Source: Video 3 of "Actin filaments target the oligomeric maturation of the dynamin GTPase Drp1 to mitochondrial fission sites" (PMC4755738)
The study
The authors image live human U2OS osteosarcoma cells to follow how Drp1, a mostly cytosolic protein needed for mitochondrial fission, behaves on mitochondria, and combine this with drug and siRNA treatments and purified-protein assays.

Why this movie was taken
It belongs to the basic description of Drp1 behaviour on mitochondria, with no drug treatment mentioned. The cell is from a stable line (gDrp1-U2OS) that expresses GFP-Drp1 while endogenous Drp1 is partly suppressed by shRNA; total Drp1 is about 1.6 times that of control cells. Green is GFP-Drp1; in this study the diffuse cytosolic signal is generally removed by thresholding, leaving spots of varying brightness that probably represent oligomers. Red is mCherry-mito7, a transiently expressed mitochondrial matrix marker. Single-panel confocal time-lapse of a small region, one z-plane, one frame every 3 s, with a clock in min:sec running from 00:00 to 02:57. Scale bar 1 µm.

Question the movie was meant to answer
How do Drp1 spots on mitochondria behave over time, and how does their behaviour relate to any change in the shape or continuity of the mitochondria?

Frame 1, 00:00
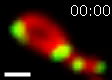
Drp1 is a GTPase that cycles between a mostly cytosolic pool and oligomers on the outer mitochondrial membrane. Other work shows that receptors such as Mff recruit it there, that it assembles around the tubule, often where ER and actin have already narrowed it, and that GTP hydrolysis then tightens the assembly. Oligomers also form and dissolve without any division, so the movie asks which spots stay, move, merge or disappear, and whether the matrix beneath them narrows or breaks.

At the start, Drp1 is already assembled on this mitochondrion, before any visible division. The matrix marker outlines a rounded body about 1.25 µm across with a dimmer centre, which could be a tubule curled into a loop or a swollen, matrix-poor region, and this body tapers into a much thinner tail. Four GFP-Drp1 spots sit along it: one caps the free end of the body, the largest lies where body meets tail, and a smaller and a fainter one sit on the tail. The cap could be left from an earlier fission, but that is a guess. The junction spot is the likeliest division site, since it lies at an abrupt change in width, although a loop closing on itself would look similar. Matrix signal runs up to it on both sides, so the organelle appears continuous, although a gap under the spot, below the resolution limit, cannot be excluded.

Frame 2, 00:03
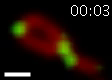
Drp1 is redistributing around the junction between body and tail, with no sign of division yet. The junction spot and the nearer tail spot are now in contact, their centres having closed from about 0.8 to 0.55 µm. The simplest reading is that the tail oligomer slid along the tubule toward the body, about 0.3 µm in 3 s, while the junction oligomer also shifted. Diffusion on the outer membrane or movement with an attached ER or actin element could do this. At this frame interval, the large spot could instead have split while the tail spot dissolved.

The far tail spot has almost vanished, fading much more than the others. Both markers dim by about half across the whole organelle, so the general loss is an imaging or focus effect and not Drp1 release; only the extra loss at the tail hints at disassembly. The end cap persists. Matrix still reaches the paired spots from both sides, and the body keeps its width and dim centre.

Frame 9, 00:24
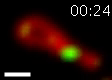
Drp1 on this mitochondrion gathered into one dominant oligomer at the neck, which then ran down and was rebuilt. The two touching spots fused by 00:06 into a single brighter spot carrying about as much Drp1 signal as the pair, which favours convergence over splitting of the large one. This assembly then weakened step by step to about a third of its signal by 00:21, while dimmer Drp1 appeared on the adjoining body, first as a patch and then as an arc reaching the neck. By 00:24 the neck spot was bright again as the arc faded. Drp1 probably shuttles along the outer membrane to feed the neck, but exchange with the cytosol or movement through the focal plane could give the same fluctuation; the matrix signal stayed steady from 00:09, so a general focus shift is unlikely.

The end cap slid about 0.4 µm around the blunt end by 00:06 and has since lost most of its signal, so its oligomer is probably disassembling or leaving focus. The far tail spot flickered: absent at 00:06, it returned by 00:21 and was faint again at 00:24.

The body now tapers more gradually into the neck. Matrix still reaches the Drp1 spot from both sides, so enrichment has so far persisted about 20 s without resolvable division.

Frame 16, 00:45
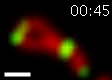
Drp1 keeps remodelling at the neck without committing to division. The neck oligomer stretched onto the tail at 00:27, was still elongated but about 0.5 µm nearer the body at 00:30, and had lost more than half its signal by 00:33, when a separate dim spot lay on the tail. It partly recovered at 00:36, was two-lobed at 00:39, and re-formed as a single spot by 00:42 that was bright at 00:45. Drp1 probably spreads or sheds along the outer membrane and then regathers, though exchange with the cytosol could contribute. The spot now lies across the tubule, as a partial or complete ring might, but this resolution cannot show that.

The end cap rebuilt from 00:27 and was strong by 00:33. It dipped at 00:36, then recovered and now spans the blunt end of the body, so my earlier reading of disassembly did not hold. The tail tip also still carries Drp1.

The tail swung sharply around the neck between 00:36 and 00:39, perhaps pulled by the cytoskeleton or ER, yet remained attached. Matrix signal overlaps the neck spot more than at 00:24, so progressive narrowing is not evident.

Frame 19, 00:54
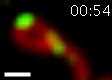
The neck assembly has loosened and spread instead of dividing the mitochondrion. Drp1 was still a bright band across the neck at 00:48, but lost about two-thirds of its signal by 00:51. By 00:54 it had regained about three-quarters, now stretched along the body side of the neck, with a faint separate spot on the tail. Matrix signal remains continuous through the neck, so even a bright, band-like assembly can relax without resolvable fission. Partial disassembly followed by rebinding, perhaps linked to GTP hydrolysis, would explain this, as would Drp1 sliding or turning away from the focal plane.

The end cap did the opposite: Drp1 there condensed into a compact spot, brightened from 00:48 to 00:54, and shifted about 0.5 µm around the blunt end. Faint Drp1 patches appeared on the body meanwhile, but transfer from neck to cap is a guess; independent exchange with the cytosol fits equally well. These opposite changes make uniform focus drift or bleaching unlikely.

The tail-tip spot faded by 00:48, and the tail then extended out of view.

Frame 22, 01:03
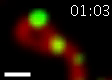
Drp1 is partitioning into discrete oligomers again, so the loosening at the neck was transient. By 00:57 it had spread into one continuous band from the neck onto the tail. By 01:00 this had resolved into two spots about 1 µm apart, and by 01:03 the neck spot was bright and compact while the tail spot had dimmed. Splitting of a mobile assembly, or loss of Drp1 between two retention sites, would explain the separation. The later brightening suggests regathering or recruitment from the cytosol, though focus could contribute. Matrix signal continues between the spots, so Drp1 divided without the mitochondrion resolvably doing so.

The end cap stayed put until 00:57, then moved about 0.5 µm along the body's flank toward the neck, mostly within 3 s. It stretched neckward at 01:00 before becoming round again. The body shifted much less, so this Drp1 probably slid along the outer membrane, although local loss and reassembly could look similar. It has not merged with the neck spot.

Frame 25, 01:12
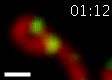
The flank Drp1 oligomer is moving toward the neck while shrinking. The two spots closed from about 1.25 to 0.9 µm by 01:09 and then held that spacing, as the flank spot dimmed step by step and became smaller by 01:12. Matrix signal in the body did not fall with it, so Drp1 is probably disassembling into the cytosol, although the spot leaving the focal plane is possible. The neck oligomer stretched toward it at 01:09 and was rounder by 01:12, with faint Drp1 between them. That bridge could carry some transfer, but the neck did not brighten to match the flank's loss.

The tail spot stayed until 01:09, then nearly vanished without any matrix break, another sign that these oligomers can dissolve without division. Matrix still runs through the neck.

The body now looks more hook-like around its dim centre, which favours a curled tubule over a swollen body. A second matrix-labelled mitochondrial segment with Drp1 at its edge has entered nearby.

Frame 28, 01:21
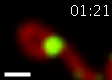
The flank oligomer has reached the neck and apparently fused with the Drp1 there, making the largest single assembly so far. Between 01:12 and 01:15 it moved about 0.6 µm neckward and touched the neck Drp1, which had become dim and diffuse. By 01:18 the two were a single, compact, intense spot, still there at 01:21. This weakens my reading that the flank oligomer was simply dissolving.

The merged spot carries about twice the Drp1 signal the touching pair had at 01:15, but only slightly more than the two separate spots at 01:12 and less than they had at 01:03. Fusion could therefore account for most of it, with Drp1 briefly lost or hidden at 01:15 and then recovered; recruitment from the cytosol may add to it, but is not needed to explain the total. The spot is clipped at the display limit, so further growth could be hidden.

Matrix still reaches the spot from both sides, and is at least as bright at the neck as on the tail. That brightness argues against marked narrowing, although overlapping membrane in a fold could mask it, so this is growth or maturation without demonstrated fission. The body shows a closed rim around its dim centre, as a curled tubule with touching ends or a swollen body would. Faint Drp1 remains on the tail.

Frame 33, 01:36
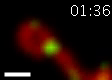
The large neck assembly has partly come apart without dividing the mitochondrion. It stayed bright and compact from 01:18 to 01:30, stretched along the body side at 01:33, and by 01:36 was round again but smaller and much dimmer. Matrix signal did not fall with it, so Drp1 probably left for the cytosol or spread along the membrane below the threshold, although slight movement out of focus is possible. With less glare, the matrix meets the spot on both sides with no visible gap. Even the brightest assembly so far has therefore not led to resolvable fission, and "maturation", as I called it, is reversible.

At the body's blunt end, Drp1 appeared strongly at 01:30, had nearly gone by 01:33, and a faint spot lay farther around the rim by 01:36. This looks like brief capture or sliding, but passage through the focal plane could match it.

The tail now appears to meet the neighbouring Drp1-bearing segment, so the two may be one bent tubule or merely overlap.

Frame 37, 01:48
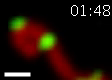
Drp1 is growing at two sites on this mitochondrion at once, still without division. At the far end of the body, a faint oligomer brightened steadily from 01:39 to 01:48 while staying near the same part of the rim. Matrix signal did not rise with it, so recruitment from the cytosol is more likely than a focus shift. The neck oligomer largely recovered by 01:39, dipped at 01:42 and was strong again by 01:45, so its earlier loss was temporary. At 01:45 a thin Drp1 strand linked it to a faint spot on the body's lower edge; by 01:48 both strand and spot had gone, perhaps drawn into the neck oligomer, though that spot did not gain signal and dissolution fits as well.

At 01:39–01:42 the body opened into a hook, which supports a curled tubule. Matrix ran past the Drp1 along the outer curve, so my "neck" may partly be where a folded tubule meets itself, with Drp1 on its inner side. The tail now curves smoothly into the neighbouring segment, favouring one bent mitochondrion.

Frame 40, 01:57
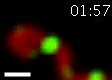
Drp1 is concentrating at the neck again while the far-end oligomer fails to last. The neck spot stretched at 01:51, then enlarged and brightened through 01:54 to 01:57, when it spanned the neck. The far-end spot nearly vanished by 01:51, partly returned at 01:54 and was faint again by 01:57, so the growth I described there was not sustained. Opposite trends argue against one focus shift; net recruitment from the cytosol probably builds the neck assembly.

The faint Drp1 on the body's lower edge reappeared by 01:51, so it had not simply been absorbed; at 01:57 it lies smeared toward the neck and could be feeding it. On the neighbouring segment, diffuse Drp1 condensed into a bright spot by 01:51, although some may have moved into view.

The body and tail now meet at a sharper bend, with less matrix visible past the spot's outer side than at 01:48. Constriction is possible, but Drp1 glare hides the contact and no gap is resolved.

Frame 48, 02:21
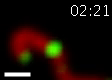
The neck Drp1 assembly has become persistent: after a slight dip at 02:00 it peaked near 02:06 and stays bright and compact through 02:21, spanning the tubule while weaker oligomers come and go. Drp1 on the tail brightened by 02:06–02:09 and had nearly dissolved by 02:21 with the matrix beneath unbroken; the neighbouring segment's spot also faded, though it may partly have left view.

The body has opened into a hook, so it is probably a curled tubule, and the lower-edge Drp1, which strengthened by 02:06, now caps its free end. Its spacing from the neck grew from about 0.75 to 0.95 µm by 02:00, as the hook opened, and reached about 1.1 µm by 02:21. A strand linked the two at 02:06, when they were already about 1 µm apart, so transfer to the neck is unproven. Drp1 stayed at the bend after the free end moved away, so contact within the fold is not what holds it there.

Matrix signal beneath the spot is now clearly lower than in the tubule beside it: at 02:03–02:15 it was about a quarter to a third below the tail side, and by 02:21 the tail side had dimmed to match. That fits constriction, but tilt of the bend out of focus could explain it; the signal never breaks, so no gap is resolved.

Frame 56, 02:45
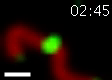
The neck Drp1 oligomer is now consolidating at one site while weaker oligomers leave or dissolve. It enlarged noticeably by 02:33 and stays intense through 02:45, slightly elongated across the bend, although near-saturation hides small changes. Net recruitment from the cytosol probably outpaces loss there, since the free-end cap carried too little Drp1, and sat too far away, to be an obvious donor.

A small oligomer touched the tail side of the neck at 02:24, then moved away unevenly along the tail: its spacing from the neck went from about 0.45 to 1 µm, back to 0.75 µm at 02:30, and out to 1.45 µm by 02:42. It may have split from the neck assembly, or be the faint tail spot that briefly approached and retreated. Movement on the outer membrane therefore runs away from the neck as well as toward it. By 02:45 I can no longer see it.

Matrix on the tail side has regained brightness while the body side has dimmed, so the weak tail signal was not lasting. The signal beneath the Drp1 spot did not recover with it and is now about a quarter below both sides. A local constriction therefore remains possible, but matrix is continuous through the spot and no division is resolved.

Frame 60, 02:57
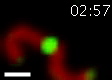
The neck Drp1 oligomer ends the movie compact and still intense, but smaller, with no resolvable division. Between 02:45 and 02:57 its long axis shortened from about 0.7 to 0.64 µm, and after a peak at 02:48 it lost about a fifth of its signal, mostly by 02:51. Its saturated core shrank as well, so net loss of Drp1 is a better reading than tightening alone. Matrix beneath it stays about a fifth to a third dimmer than in the tubule beside it, without a break, so a constriction remains possible. Dim matrix on the outer side of the bend is now easier to see, so the oligomer may lie toward the inner side rather than form a centred ring.

The free-end cap brightened until 02:51 and faded by 02:57, while faint Drp1 appeared briefly on the outer curve; rapid exchange or brief capture would explain both. Drp1 on the neighbouring segment now caps the end of the visible matrix, partly because that region moved into view.

Over three minutes, Drp1 moved, merged, separated and dissolved, and even its longest-lasting assembly produced no visible fission. Oligomerization alone was therefore not enough within this window, although division could follow later.

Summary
Drp1 exchanges between cytosol and outer mitochondrial membrane, where it forms oligomers that can, in other work, constrict and divide the tubule. Here several oligomers shared one mitochondrion and were continually remodelled. Two converged and fused at the neck between 00:00 and 00:06. The neck assembly then ran down by 00:21, recovered, fluctuated, spread and separated into two spots by 01:00, while the matrix stayed continuous. Another oligomer travelled along the body's flank from about 00:57 and joined the neck by 01:18, giving a very bright spot that had partly come apart by 01:36. From 01:57 to 02:57 the neck again held an intense, compact assembly, which rose and fell without a net gain, while those on the tail and free end came and went. Its rises at 01:48–01:57 and 02:30–02:33 had no obvious donor, so recruitment from the cytosol probably contributed. Meanwhile the rounded body opened into a hook, first at 01:39 and lastingly from about 02:00, so it was probably a curled tubule rather than a swollen one. From about 02:00 matrix signal under the neck spot was mostly a fifth to a third below the weaker of its two sides, but it never broke. No division was resolved.

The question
The movie answers the first half fairly clearly: Drp1 spots move along mitochondria, merge, separate, brighten and fade within seconds, and one site can hold a large assembly for about a minute (00:00–00:06, 00:57–01:03, 01:12–01:21, 01:57–02:57). It answers the second half only partly. Neither fusion nor growth of Drp1 was followed by a visible matrix break, and matrix met the neck spot from both sides at 00:45, 01:21, 01:57 and 02:57. Drp1 assembly is therefore not immediately followed by fission. A visible break can be recorded this way: in another movie of the study (Video 2), a mitochondrion parted at a Drp1-bearing bend between 01:09 and 01:12, leaving Drp1 on both new ends. The dimmer matrix beneath the late neck spot could reflect narrowing or tilt out of focus, a very small gap cannot be excluded, and the outer membrane was not labelled. One mitochondrion cannot show how often assemblies lead to division.

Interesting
1. Drp1 repeatedly reassembled near the same neck or bend after weakening (00:21, 00:51, 01:36). A local receptor cluster, ER or actin contact, or membrane curvature could retain it. In other work, Drp1 oligomers scan the mitochondrial surface and stall where it is already narrowed [PMC13364638]. It also stayed after the fold opened, so contact of the tubule with itself is not required. Recurrence is clear, but the cause is a guess. Imaging Mff, ER and actin together, then depleting each, would test this.

2. Fusion may conserve Drp1 more than it recruits it. The spot at 00:06 carried about the signal of the pair at 00:03; the spot at 01:18–01:21 had twice that of the touching pair at 01:15, but only slightly more than the separate spots at 01:12 and less than at 01:03. Confidence is moderate to low because saturation and focus limit the comparison. Unsaturated volumetric imaging with photoactivatable Drp1 could separate transfer from cytosolic recruitment; GTPase mutants would test the role of hydrolysis. The GFP tag may matter too: in other work GFP-tagged Drp1 assemblies resisted GTP-driven disassembly [PMC7479153].

3. The closed-looking body opened into a hook (clear by 02:21), and Drp1 appeared intermittently at its free end. Opening is clear, although tilt could contribute; any Drp1 role is speculative. The end could favour Drp1 through curvature or be left from earlier fission. Volumetric super-resolution imaging with an outer-membrane marker, started before ends form, and Drp1 depletion would distinguish these.

